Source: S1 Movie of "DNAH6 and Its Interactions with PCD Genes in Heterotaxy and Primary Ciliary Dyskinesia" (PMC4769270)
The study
The authors study DNAH6, a predicted inner dynein arm heavy chain gene, using sequencing of patients with heterotaxy (left-right patterning defects) and gene knockdown in human and mouse airway epithelium and in zebrafish embryos.

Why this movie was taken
It is the control for DNAH6 knockdown in human airway cells. Nasal epithelium from healthy people was grown as a monolayer, in which cells lose their cilia, treated with lentivirus expressing a non-specific scrambled shRNA, then moved to suspension culture, where cilia can regrow (usually 7-14 days). Single panel, labelled "Ctrl KD" (control knockdown). Transmitted-light high-speed videomicroscopy, greyscale, with no fluorescent marker; the paper describes differential phase contrast optics and a 100x oil objective for the nasal tissue. Captured at 200 frames per second and played at 30 (15% of real time); if no frames were dropped, frames are 5 ms apart. No clock is printed. Scale bar 10 µm.

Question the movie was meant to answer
What are the cilia and their motion like along the surface of regrown human airway epithelium after control shRNA treatment?

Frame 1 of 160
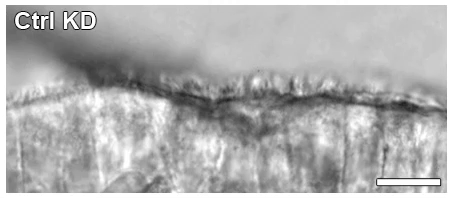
Reciliated human nasal epithelium is seen here in side view: columnar cells stand side by side, their lateral borders visible as faint vertical lines, and their apical surfaces form a continuous edge facing the medium. Multiciliated cells normally carry hundreds of motile cilia, each built on a basal body docked beneath the apical membrane. In each axoneme, dynein arms slide neighbouring microtubule doublets, and the structural links turn sliding into bending. Outer arms mainly set beat frequency and power, while inner arms, to which DNAH6 is predicted to belong, mainly shape the bend. Coordinated beating moves mucus across the airway.

These cells lost their cilia as a monolayer and received scrambled shRNA, so DNAH6 should be intact. The movie tests whether infection and regrowth alone leave cilia present and motile, the baseline for the knockdown.

Cilia have regrown along most of the visible apical edge, as a fringe of fine upright projections above the dark apical band. The fringe reaches only about 3–4 µm, against roughly 6–7 µm for mature airway cilia; incomplete regrowth, bending or tilt out of focus could each explain this. The shafts point in slightly different directions, perhaps because they were caught at different beat phases, but one frame cannot establish motion.

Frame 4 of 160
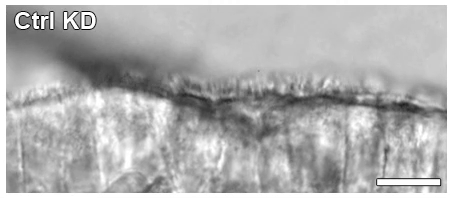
The regrown cilia are moving, and most likely beating: within about 15 ms the shafts along the middle of the apical edge change lean and outline, while the apical band and lateral cell borders beneath move together by less than 0.2 µm. The larger displacement is therefore confined to the cilia and is not a shift of the tissue. One tall dark shaft fades and shortens progressively from frame to frame, as expected if it bends over or swings out of the focal plane, while a nearby tuft becomes a sharper, slanted bundle. Neighbouring cilia are thus changing differently, which fits different beat phases, though a travelling wave is not yet evident.

Healthy nasal cilia averaged about 9 Hz in explant spheroids (PMC5364668) and 12 Hz at room temperature (PMC8305583), so this interval would cover only about a tenth to a fifth of a cycle. The likely driver is ATP-powered dynein sliding of doublets, but passive pushing by neighbours or fluid is not excluded until the motion repeats. Power and recovery strokes cannot yet be told apart.

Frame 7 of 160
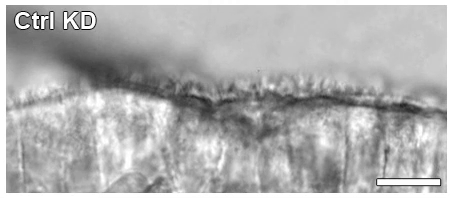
The cilia keep changing shape through a second 15 ms, and now on both sides of the notch in the apical edge, probably where two bulging cells meet. On one side a dark upright shaft shortens and broadens into a triangular tuft, as if cilia bend so that their tips overlap, or tilt through the focal plane. On the other side, blurred shafts resolve into several slanted ones. Adjacent groups therefore still look different from one another, and no clear wave passes between them.

The dark apical band barely moves, so bending is confined to the shafts. That fits basal bodies held firmly in the apical cortex, which in multiciliated cells depends on rootlets and an actin and microtubule network; anchorage lets dynein-driven sliding become bending rather than rocking of the base.

About 30 ms have now elapsed, less than half a cycle at 10–15 Hz. No tuft has clearly returned to its starting shape, so rhythmic beating remains likely but unproven.

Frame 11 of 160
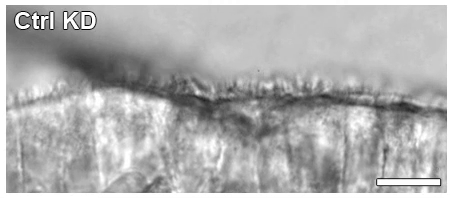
The cilia are still bending, and this 20 ms stretch shows individual strokes progressing gradually. Just beside the notch, a low, blurred tuft sharpens step by step into a slanted bundle whose tips lean away from the notch, while its middle shifts about 1 µm toward the notch; several cilia are probably moving together into the focal plane. Neighbours on one cell commonly align through similarly oriented basal bodies and the fluid they share. Across the notch, an upright shaft darkens and lengthens midway through the interval, then becomes less distinct, while thin, near-vertical shafts become clearer around it. Such changes in apparent length suggest that tilt through focus explains part of the fringe's shortness, though incomplete regrowth remains possible.

The apical band and cell bodies stay almost still. About 50 ms have now passed, roughly half a cycle at 9–12 Hz, or less if these cilia beat more slowly, and no complete return is evident. The gradual, differing movements fit dynein-driven beating at different phases, but beat frequency and effective stroke direction cannot yet be assigned.

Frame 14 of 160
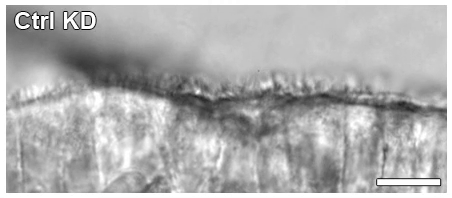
The cilia beside the notch carry on with the same swing and have not yet reversed. The slanted bundle that sharpened over the previous 20 ms loses its distinct edges, but its upper part keeps moving toward the notch, by about 0.5 µm in 15 ms, continuing the drift of its middle part. Dynein on one side of the axoneme is probably still driving this bend; the fading edges may mean that the cilia are separating or tilting out of focus.

Across the notch, fine upright shafts give way to shorter, oblique ones close to the cell surface, while farther along a dark shaft becomes distinct and stands nearly upright. The oblique shafts seem to lean the same way along the epithelium as the bundle, as a shared beat axis would predict, but their differing timing keeps a travelling wave unproven.

The apical band stays nearly still. About 65 ms have elapsed without any tuft returning to an earlier posture, so a full beat here probably takes longer than that.

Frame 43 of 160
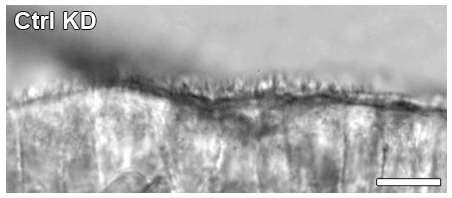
The cilia now show evidence of repeated beating, so the epithelium has regained motile cilia as well as ciliary structure. Beside the notch, the slanted bundle seen about 50 ms into the recording forms again near the same place roughly 27 frames later, a beat of about 135 ms or 7.4 Hz if no frames were dropped. At the far end of the row, a pale, out-of-focus tuft sweeps about 4 µm away from the notch in about 60 ms and reaches the outer position it last held some 30 frames earlier, nearer 6.5 Hz. These rates are below the 9–12 Hz averages reported for healthy nasal cilia (PMC5364668, PMC8305583), perhaps because of temperature or recent regrowth.

This return makes active, dynein-driven bending much more likely than a single passive push. On the cells between, pale shafts rise obliquely and fade about every 14 frames, roughly twice per beat, as expected if cilia pass upright once in each direction. A thin dark line above their apical band stays in place throughout, so it is probably not a folded posture of the cilia.

The apical band and cell bodies keep their form, but shift together from side to side by up to 0.4 µm, from either ciliary force or the stage. Effective stroke direction and metachronal coordination remain unclear.

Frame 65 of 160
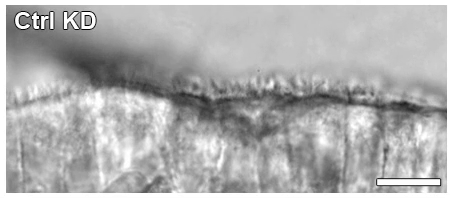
The epithelium is holding steady, beating with no sign of slowing or stalled patches in focus. Across the notch, one conspicuous pale tuft stands tall, narrows and disappears, then begins to reappear about 12 frames (60 ms) after it was tallest. That is half a beat: on this cell, postures 13 frames apart are opposite and the same posture comes back after about 27 frames, or 7.4 Hz. The tuft therefore probably comes into view on the way out and again on the way back, as expected if each axoneme alternates its active doublets.

On the cells farther along, short dark shafts become distinct above the persistent thin line, which is partly broken where they stand. At the far end of the row, the pale tuft swings back toward the notch and then starts outward again, so beating is rhythmic on more than one cell. The dark apical band keeps its thickness, and the cell bodies and lateral borders are unchanged, so basal anchorage appears intact.

Neighbouring groups still differ in phase, but I cannot follow a wave between them. So far, scrambled shRNA and regrowth are compatible with sustained beating, though normal waveform remains unproven.

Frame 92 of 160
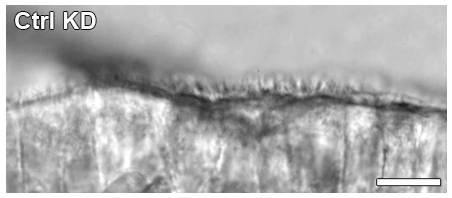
The epithelium keeps beating, with no sign of fatigue or stalled cilia in focus. On the cell just across the notch, these 27 frames (135 ms) are about one full cycle, and the pale tuft conspicuous at the last note stands again in nearly the same place. At the far end of the row the beat is slower: the pale tuft reaches its outer limit about 45 ms in, 31 frames after the time before, and takes about 80 ms to drift back toward the notch. Cells in one row therefore run at different rates, about 7.4 and 6.5 Hz, which would keep their phases drifting apart.

Beside the notch, a straight shaft or tight bundle, about 3–4 µm long in focus, leans away from its base for roughly 10 ms. Its lower part then fades, leaving a compact dark spot above the membrane for longer. Dynein-driven bending probably carries the cilia from an extended to a curved or tilted posture, perhaps from effective to recovery stroke, but without visible fluid flow I cannot assign the strokes.

The cell bodies and apical cortex remain still, so anchorage holds.

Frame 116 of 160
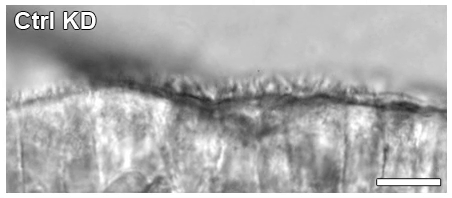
The regrown cilia keep beating without losing ground: both sides of the notch remain active after about 575 ms, roughly four or five beats at the 7–8 Hz measured around it. Cilia around the notch again fan outward in slanted tufts. On the near side, these 24 frames (120 ms) are close to one beat, about 8.4 Hz, while the pale tuft at the far end of the row makes its next outward sweep on its slower, 31-frame cycle.

The beat seems uneven in time. On one side of the notch, cilia hold a compact, dark tuft for about 25 ms, then separate into slanted shafts within about 10 ms. Across the notch, cilia gathered low over the apical membrane rise at nearly the same time. Airway cilia typically have a fast effective and a slower recovery stroke, so dynein switching could produce this asymmetry, though a tuft lingering in focus could mimic it.

Cell bodies and apical cortex are unchanged. I still see no travelling wave.

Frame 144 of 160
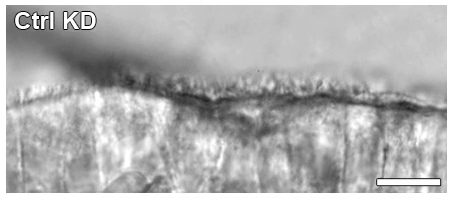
The epithelium is in the same working state: cilia on both sides of the notch still beat after about 715 ms, roughly five or six cycles at 7–8 Hz, while the apical cortex and cell bodies stay put. ATP supply and basal anchorage are therefore adequate on this short timescale.

Cilia just across the notch lie in a low, dark arch early in this interval. In the latest stretch they remain distinct, nearly upright shafts for about 25 ms, then gather low again within about 10 ms. On the near side, a tuft instead forms a brief triangle that loosens within about 15 ms. Different sites thus hold different postures longest, so dwell time is weak evidence for effective and recovery strokes; tilt through focus may shape it.

The rim of the notch has the least regular rhythm, perhaps because cilia from two bulging cells overlap there, whereas the tuft at the far end of the row sweeps outward on time, 31 frames after its last sweep. Neighbouring tufts peak at different times, without a traceable wave. As a control, scrambled shRNA treatment and regrowth permit sustained motility, though normal waveform remains unproven.

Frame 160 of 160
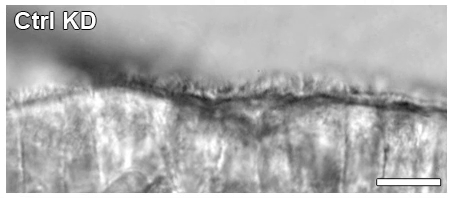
The epithelium ends the recording still beating, and the cilia around the notch pass from a raised to a folded posture. Across the notch, shafts that stand upright for roughly the first 25 ms lean over, and by about 55–65 ms they form a dark, low bundle with a pale gap between it and the membrane. On the near side, a tuft stands tallest about 40 ms in, then shortens into a compact clump. The gap suggests that the shafts arch, with their distal parts over the surface, as dynein-driven bending would produce, though tilt through focus could contribute.

The low bundle resembles the arch seen at the last note, but so short an interval is well under one beat on the regular cells, so the match may reflect overlapping cilia at the rim or the two halves of one stroke. The apical cortex stays still.

Over about 0.8 s, five to seven beats depending on the cell, scrambled shRNA and regrowth thus leave cilia present and persistently motile, a usable baseline for DNAH6 knockdown. This side view does not establish normal waveform, metachronal coordination or mucus transport.

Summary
Multiciliated human nasal epithelial cells beat their regrown cilia throughout the roughly 0.8 s recording. Each cilium is anchored by a basal body in the apical cortex. Dynein arms slide axonemal doublets, and structural links turn that sliding into bending; this mechanism is known from other work. Here, shafts changed lean within 15 ms (frames 1–4). A slanted bundle beside the notch swung slowly toward it over frames 8–20 and formed again around frames 36–40, the first clear repeat. Raised and lowered postures recurred until frame 160 without slowing, while the apical band and cell bodies kept their form and only shifted together by up to 0.4 µm.

One beat takes 22–31 frames (110–155 ms), or about 6.5–9 Hz if no frames were dropped. Cilia come into view about every 13–14 frames on some cells, but postures that far apart are opposite, so these are half-beats, as when a cilium passes upright once in each direction. The kymograph, sampled on the near side of the notch, shows beats of 19–27 frames, averaging about 8.4 Hz. The rhythm is regular on most cells and least so at the rim of the notch. Neighbouring groups differed in phase, without a traceable wave.

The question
After scrambled shRNA, the regrown epithelium carries a nearly continuous fringe of short-looking cilia that beat persistently and rhythmically. The movie answers the question partly: presence, motility and rate are clear, waveform and coordination are not. Frame 1 shows the fringe; frames 1–14 show bending over a steady cortex; the repeat near frame 38 and the 31-frame sweeps at the far end of the row show rhythm. Overlapping cilia and tilt through focus prevent tracing a whole stroke, assigning its effective direction or measuring transport. In the matching DNAH6-knockdown movie, most of the fringe moves little more than the cell bodies, with one locally moving patch; contrast and focus differ, and more cells are needed to size the effect.

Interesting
First, beat rate differs along one epithelium: about 8–9 Hz on the near side of the notch, 7.4–7.7 Hz just across it and 6.5 Hz at the far end, each stable through the movie. Cells that differ in rate cannot stay in step, which could explain the missing wave. I am fairly sure of the rates, less sure whether maturity, load or ATP sets them. Following the same cells at controlled temperature through days 7–14, infected and uninfected, would test this.

Second, the fringe is only about 3–4 µm high, against about 7 µm for brushed airway cilia and 4.7 µm in fixed biopsies (PMC2790614). This suggests incomplete elongation, bending or tilt; I am moderately sure of the height but not the cause. Acetylated-tubulin staining or electron microscopy during regrowth would give true lengths.

Third, the far tuft swings away from the notch in about 60 ms and takes about 90 ms to return. The faster swing could be the effective stroke, but confidence is low because the tuft is out of focus. Bead tracking and imaging from above would show whether fluid moves that way.

